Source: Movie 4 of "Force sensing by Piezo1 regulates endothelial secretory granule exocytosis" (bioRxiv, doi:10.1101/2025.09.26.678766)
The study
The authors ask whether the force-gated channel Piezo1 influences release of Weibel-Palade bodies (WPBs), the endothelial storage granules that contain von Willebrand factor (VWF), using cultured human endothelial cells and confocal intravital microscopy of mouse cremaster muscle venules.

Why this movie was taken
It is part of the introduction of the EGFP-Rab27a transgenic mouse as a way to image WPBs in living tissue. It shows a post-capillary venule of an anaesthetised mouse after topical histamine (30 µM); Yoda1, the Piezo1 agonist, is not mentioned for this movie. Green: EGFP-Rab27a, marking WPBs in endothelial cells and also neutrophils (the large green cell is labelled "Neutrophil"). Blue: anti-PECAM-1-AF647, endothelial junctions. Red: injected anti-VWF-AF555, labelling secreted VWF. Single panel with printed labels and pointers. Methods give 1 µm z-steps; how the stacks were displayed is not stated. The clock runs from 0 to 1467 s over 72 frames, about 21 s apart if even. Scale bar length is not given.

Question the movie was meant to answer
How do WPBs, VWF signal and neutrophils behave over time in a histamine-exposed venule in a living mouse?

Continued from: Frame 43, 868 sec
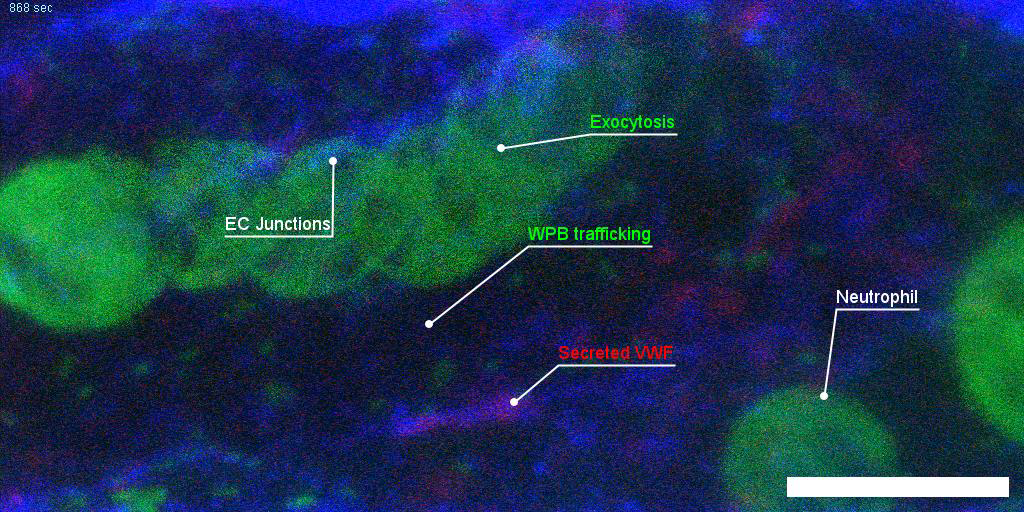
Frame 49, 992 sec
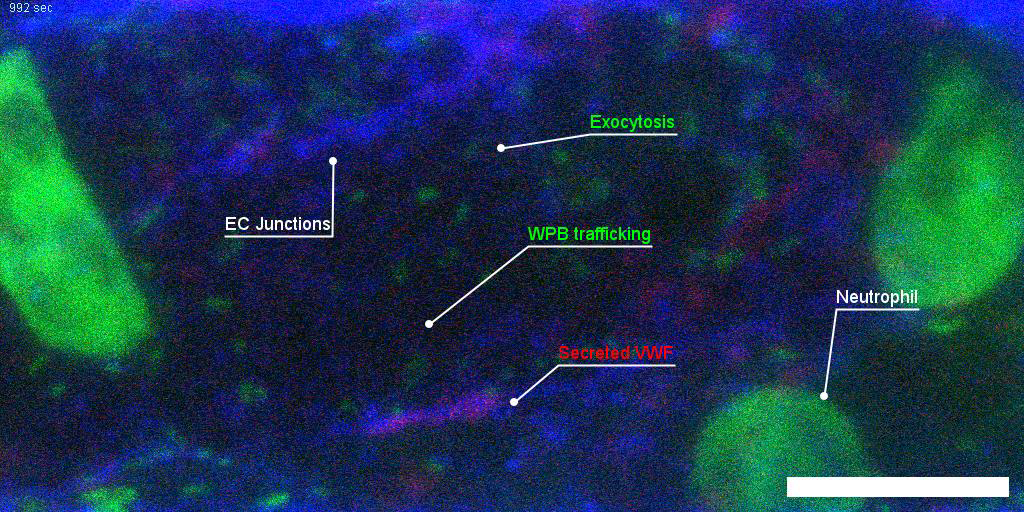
A neutrophil on the downstream endothelium now shifts from arrest to polarised adhesion, the clearest change of shape so far. The bright, rounded downstream profile of 868 s stays put while the rollers beside it clear by 909 s, so it was an attached cell. It puts out a small point at 909 s, becomes pear-shaped by 950 s and is long and narrow by 992 s, lying obliquely across the vessel wall. In venules generally, integrin attachment and actin-driven front-rear polarity produce this shape and precede crawling; no crossing is visible here.

Upstream, the larger neutrophil moves modestly downstream and also becomes pear-shaped. The labelled neutrophil keeps its place relative to the WPBs, as the tissue has drifted. Another neutrophil passes between them at 950 s, and faint profiles, one over the VWF patch, have gone by 992 s.

WPBs reappear by 888 s where the rollers passed, supporting display scaling. The VWF patch persists, with no clear fusion.

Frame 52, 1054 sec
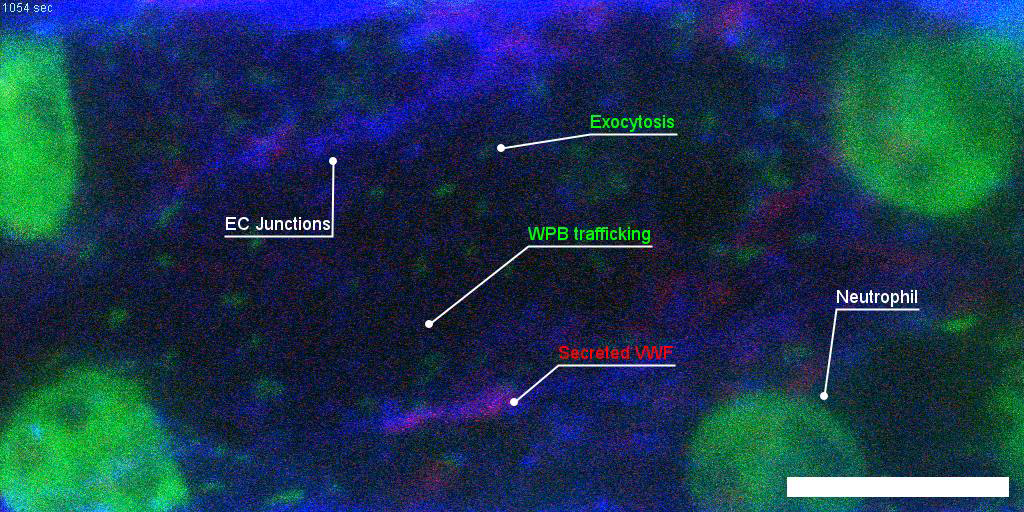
The arrested downstream neutrophil turns its polarised shape into movement: its narrow lower end holds until 1012 s, shortens at 1033 s and has withdrawn by 1054 s, leaving the visible part shorter and more upright. This fits crawling by retraction of an attached end, probably driven by actomyosin, although part of the cell is out of view and no crossing of the endothelium is visible. Upstream, the pear-shaped cell instead rounds up and shifts about half a diameter across the wall, so its polarity was transient.

Faster neutrophils still pass: faint, overlapping profiles span the central endothelium at 1012 s and clear by 1033 s. Another appears beside the VWF patch at 1033 s and, if the same cell, has moved about one diameter downstream by 1054 s. Its EGFP-Rab27a-poor spot is probably nuclear.

The retracting neutrophil uncovers endothelial WPBs, and central WPBs keep their arrangement after allowing for tissue drift. The VWF patch persists, with no clear fusion.

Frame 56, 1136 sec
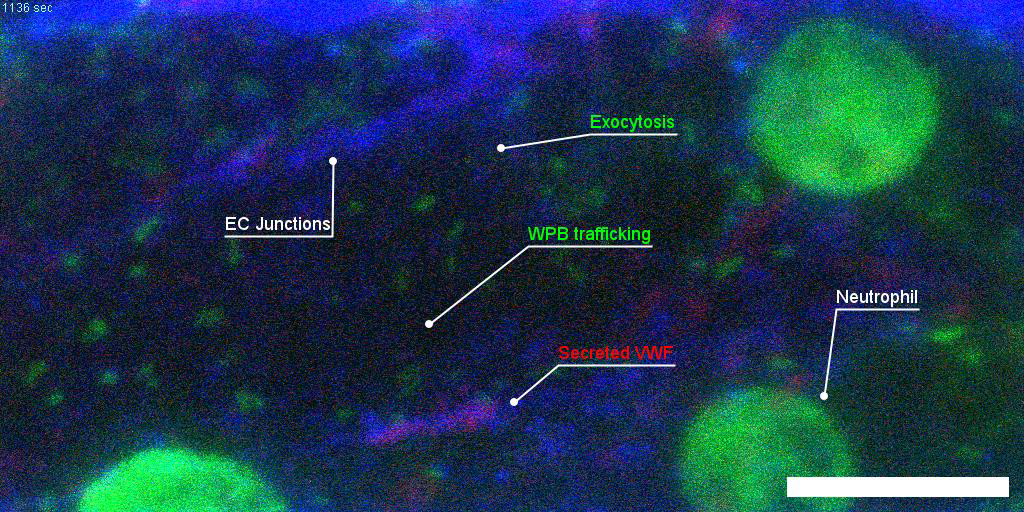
The WPB rod at the exocytosis label begins to vanish, the first change here that looks like release of a single granule. The rod is clear at 1054 s, is covered by a rolling neutrophil at 1074 s, and at 1095 s is a smaller, rounder and fainter spot; by 1136 s almost nothing remains, while neighbouring WPBs stay visible. In cultured endothelium a fusing WPB collapses from a rod to a sphere (PMC4169479), so exocytosis fits, although no anti-VWF signal appears there and movement out of the imaged depth is possible. The roller may have triggered it or merely passed: rollers covered this site at 868 s without loss.

At the lower wall a neutrophil that had been rolling switches to crawling. From 1074 s it moves upstream by roughly half a diameter, against both the rolling direction and the slight tissue drift, while shifting sideways past the border. Flow would not push it that way, so it is probably held by integrins and driven by its own actin. No crossing is visible.

The rounded upstream neutrophil edges downstream, the labelled one holds its place, and the polarised cell slips out of view. Fast rollers cross until 1116 s. Most WPBs and the junctional VWF patch remain.

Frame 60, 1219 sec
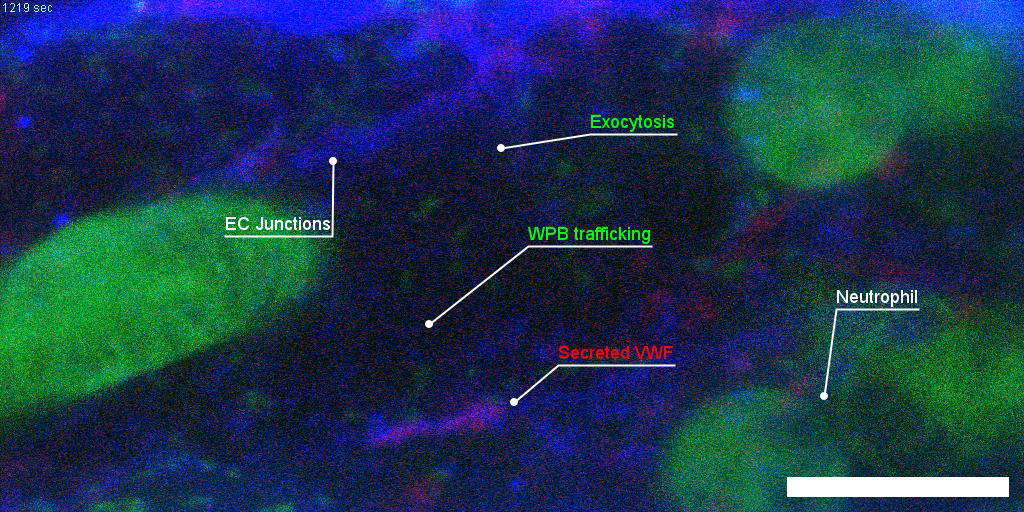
The WPB at the exocytosis label is gone by 1157 s, and its place stays empty when uncovered at 1178 and 1219 s. The WPBs beside it keep their positions and brightness relative to each other, so display dimming does not explain the loss. Fusion is a likely cause, but no secreted VWF is visible at the spot; it may have been carried off by flow or been too little to detect, or the granule may have moved out of depth.

Fast-rolling neutrophils again dominate this endothelium. At 1178 s overlapping profiles form a chain on the downstream side, most likely one or two cells caught repeatedly during the z-stack. They clear by 1198 s, when another neutrophil appears near the upper junction. If the same cell, it has rolled about one cell length downstream by 1219 s.

At 1178 s, thin EGFP-Rab27a-positive strands, partly with PECAM-1 signal, lie along the flow axis beside the VWF patch and vanish within 21 s. Mouse neutrophils rolling on P-selectin at high shear pull tethers in flow chambers (PMC4928115), but a fast cell distorted by scanning looks equally possible.

The crawling neutrophil slips sideways out of view. WPBs under the 1178 s chain keep their arrangement, and the VWF patch persists.

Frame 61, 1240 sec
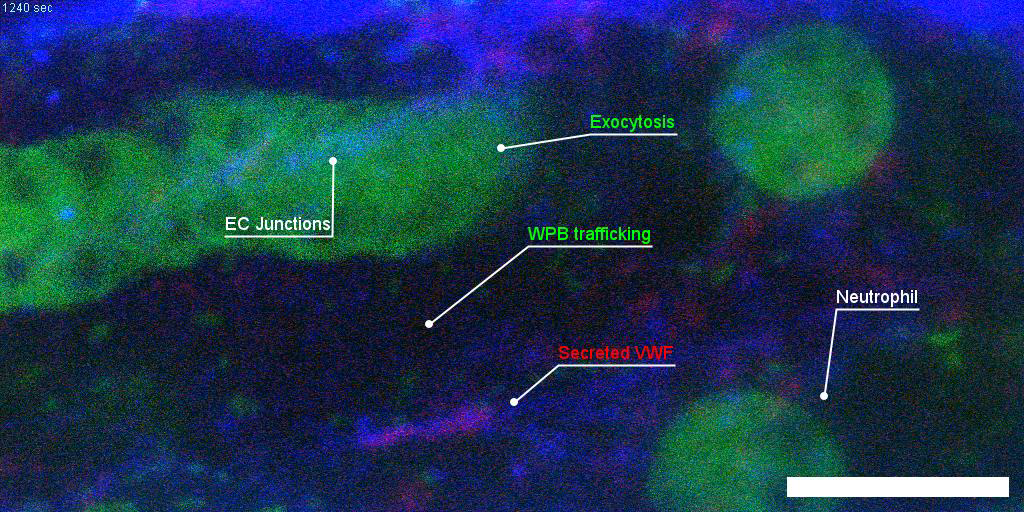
Fast-rolling neutrophils keep sweeping this endothelium while the two attached cells hold on. The elongated roller has cleared most of the downstream stretch, and overlapping neutrophil profiles now run along the upper junction to the exocytosis site. These are probably one or two new arrivals caught repeatedly during the z-stack, perhaps including cells seen faintly behind the attached pair at 1219 s. Their several EGFP-Rab27a-poor patches are probably nuclear lobes.

The attached neutrophils shift by less than a tenth of a diameter, about as much as the VWF patch, so tissue drift explains their motion. They stay rounded as neighbours pass, which fits longer-lived bonds, probably integrin-assisted.

A PECAM-1 spot stays in place as the rollers change above it, so it probably belongs to the vessel wall. Endothelium uncovered on both the downstream and upstream sides still contains WPBs, with no new VWF patch. The rollers hide part of the central cell, so no fusion can be called there.

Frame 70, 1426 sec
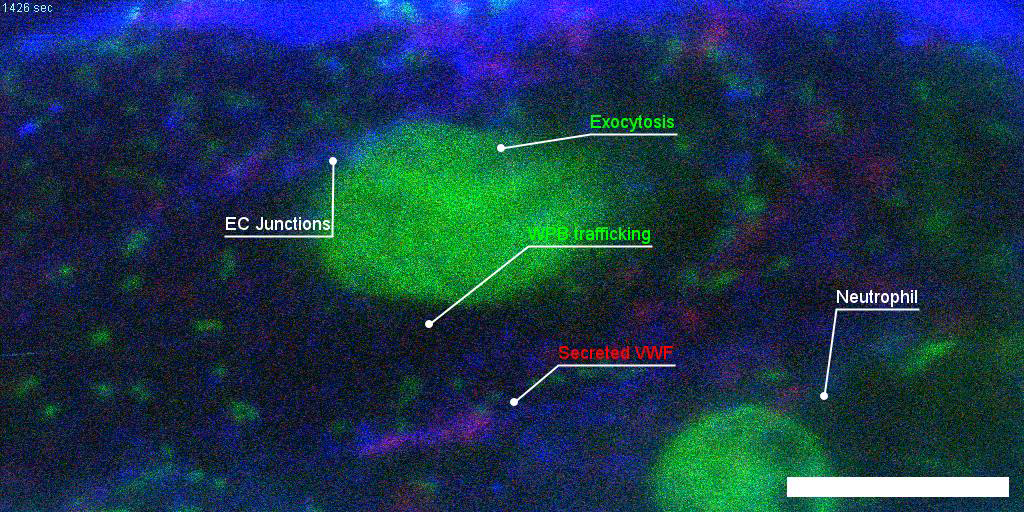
An upstream neutrophil that had held on for minutes while others rolled past now lets go, so its bonds, which I read as longer-lived and probably integrin-assisted, were reversible. It stays round and edges downstream until 1322 s, shifts about a quarter of a diameter by 1364 s, then half a diameter by 1405 s with a blunt corner at its rear. By 1426 s it has moved more than one further diameter and looks elongated. This acceleration fits bonds failing under flow, perhaps last at the rear, though the final elongation may be partly scanning motion. The labelled neutrophil stays put.

Rollers keep passing before the release: one abuts the attached cell at 1260 s, overlapping profiles sweep the central endothelium around 1281 s, a newcomer lies against the cell's upstream side at 1322 s, and a chain runs along the upper junction at 1343 s. Contact may therefore have helped loosen it, but release follows only gradually. The attached neutrophils dim with the WPBs at 1281 s, supporting display scaling.

The endothelium uncovered by the departing cell keeps its PECAM-1 spot, which therefore belongs to the vessel wall, and contains several WPBs without a new VWF patch. The junctional VWF persists. No new fusion is clear.

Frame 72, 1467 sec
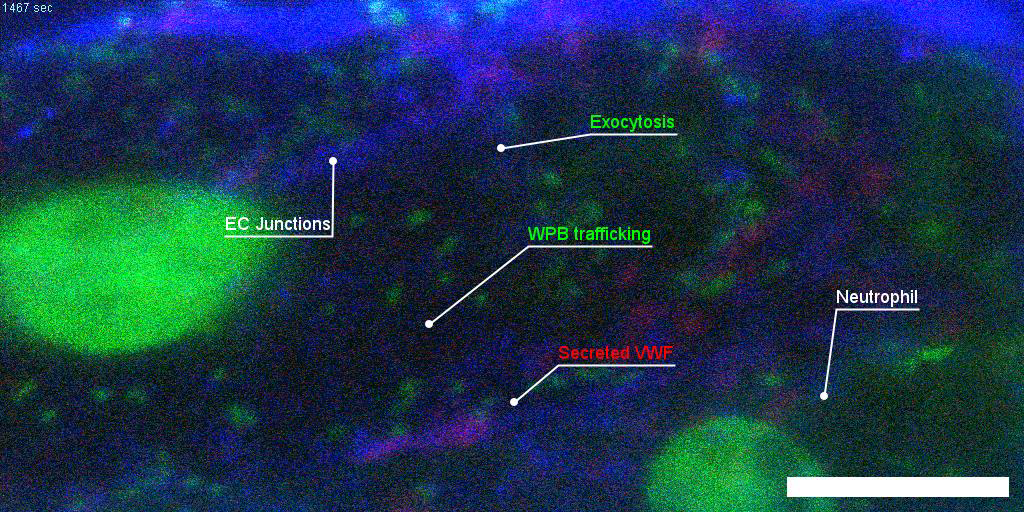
The released neutrophil rolls on without re-arresting: it covers about nine-tenths of its diameter by 1446 s and most of another by 1467 s, drifting sideways across the wall as it leaves view. It is compact at 1446 s and elongated again at 1467 s, so its stretching is transient, either deformation under flow or motion during scanning. The labelled neutrophil shifts back and forth by only about a tenth of a diameter, still held.

The PECAM-1 junction the roller crossed remains in place. The central endothelium it uncovered holds roughly ten WPB rods and spots with no new VWF patch. The exocytosis site is clear again and still empty: the rod last seen clearly at 1054 s, and missing from 1157 s, has not come back into view, and no secreted VWF lies beside it. A lasting loss fits fusion of that granule, without proving it. The WPB that made the long early run still sits near where it stopped.

After 1467 s this endothelium therefore retains many WPBs and a persistent junctional VWF patch while neutrophils come and go. That argues against wholesale degranulation; other single fusions between frames could have been missed.

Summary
Venular endothelium stores VWF in WPBs; histamine, through calcium, makes some fuse, releasing VWF and, in other work, exposing P-selectin that supports neutrophil rolling. Here, scattered EGFP-Rab27a rods and spots fill the endothelial cells at 0 s, and anti-VWF already marks the lower junction. One WPB ran about 0.7 of a neutrophil diameter from the trafficking label (20-186 s) and then stopped, probably along a microtubule. At the exocytosis label a rod became a small round spot and vanished (1054-1157 s), a likely single fusion. Most other WPBs I could follow held their places; their repeated dimming tracked bright neutrophils and reversed when these left, so it is probably display scaling. Neutrophils rolled along the wall in one direction, presumably with flow, from about 206 s. Some paused and restarted (289-475 s, 620-744 s), some crawled against that direction (785-868 s, 1074-1136 s), and one polarised and retracted its narrow end (868-1054 s). A cell attached for minutes let go by 1426 s. No transmigration was visible. At 1467 s many WPBs and the junctional VWF patch remained, against wholesale degranulation.

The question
The movie answers it in good part. WPBs are resolved in living endothelium and are mostly retained (0, 764, 1467 s); one makes a long directed run (20-186 s), and one is lost at the exocytosis label (last clear at 1054 s, small and round at 1095 s, gone by 1157 s). That loss fits exocytosis, but no VWF appeared there, a neutrophil covered the site at 1074 s, and movement out of the imaged depth cannot be excluded. Neutrophil behaviour is clearest: cells roll, pause, crawl and detach (289-475, 702-764, 785-868, 1426-1467 s). Secreted VWF persists at the lower junction without growth (0, 1054, 1467 s); it was present at the start, so its release was not seen. Without an untreated venule, nothing here can be attributed to histamine.

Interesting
1. Neutrophils cross the VWF patch without stopping there or visibly removing it (475, 682 s). VWF may therefore not be their main anchor, although cells could pass at another depth. Moderately sure. Test by blocking VWF or P-selectin separately and measuring rolling speed and pauses.

2. WPB arrangements survive repeated neutrophil contact (496, 764, 1467 s), yet the one likely fusion came as rollers crossed its site (1074 s); an earlier crossing there (868 s) had no such effect. Contact forces seem too weak or brief for wholesale release, and whether they can trigger a single WPB is open, since one coincidence proves nothing. Moderately sure for mass release, unsure for single fusions. Test with faster imaging at fixed display scaling, an endothelial calcium reporter and a fusion reporter, with and without endothelial Piezo1.

3. Attachment is reversible and varies between neighbouring cells: one slow cell left after a roller touched it (702-744 s), while others crawled upstream. Collisions may dislodge weakly bound cells, or bonds may simply fail. Confident about the movement, unsure about the cause. Test by comparing detachment rates with and without contact, measuring flow, and blocking Mac-1 or LFA-1.

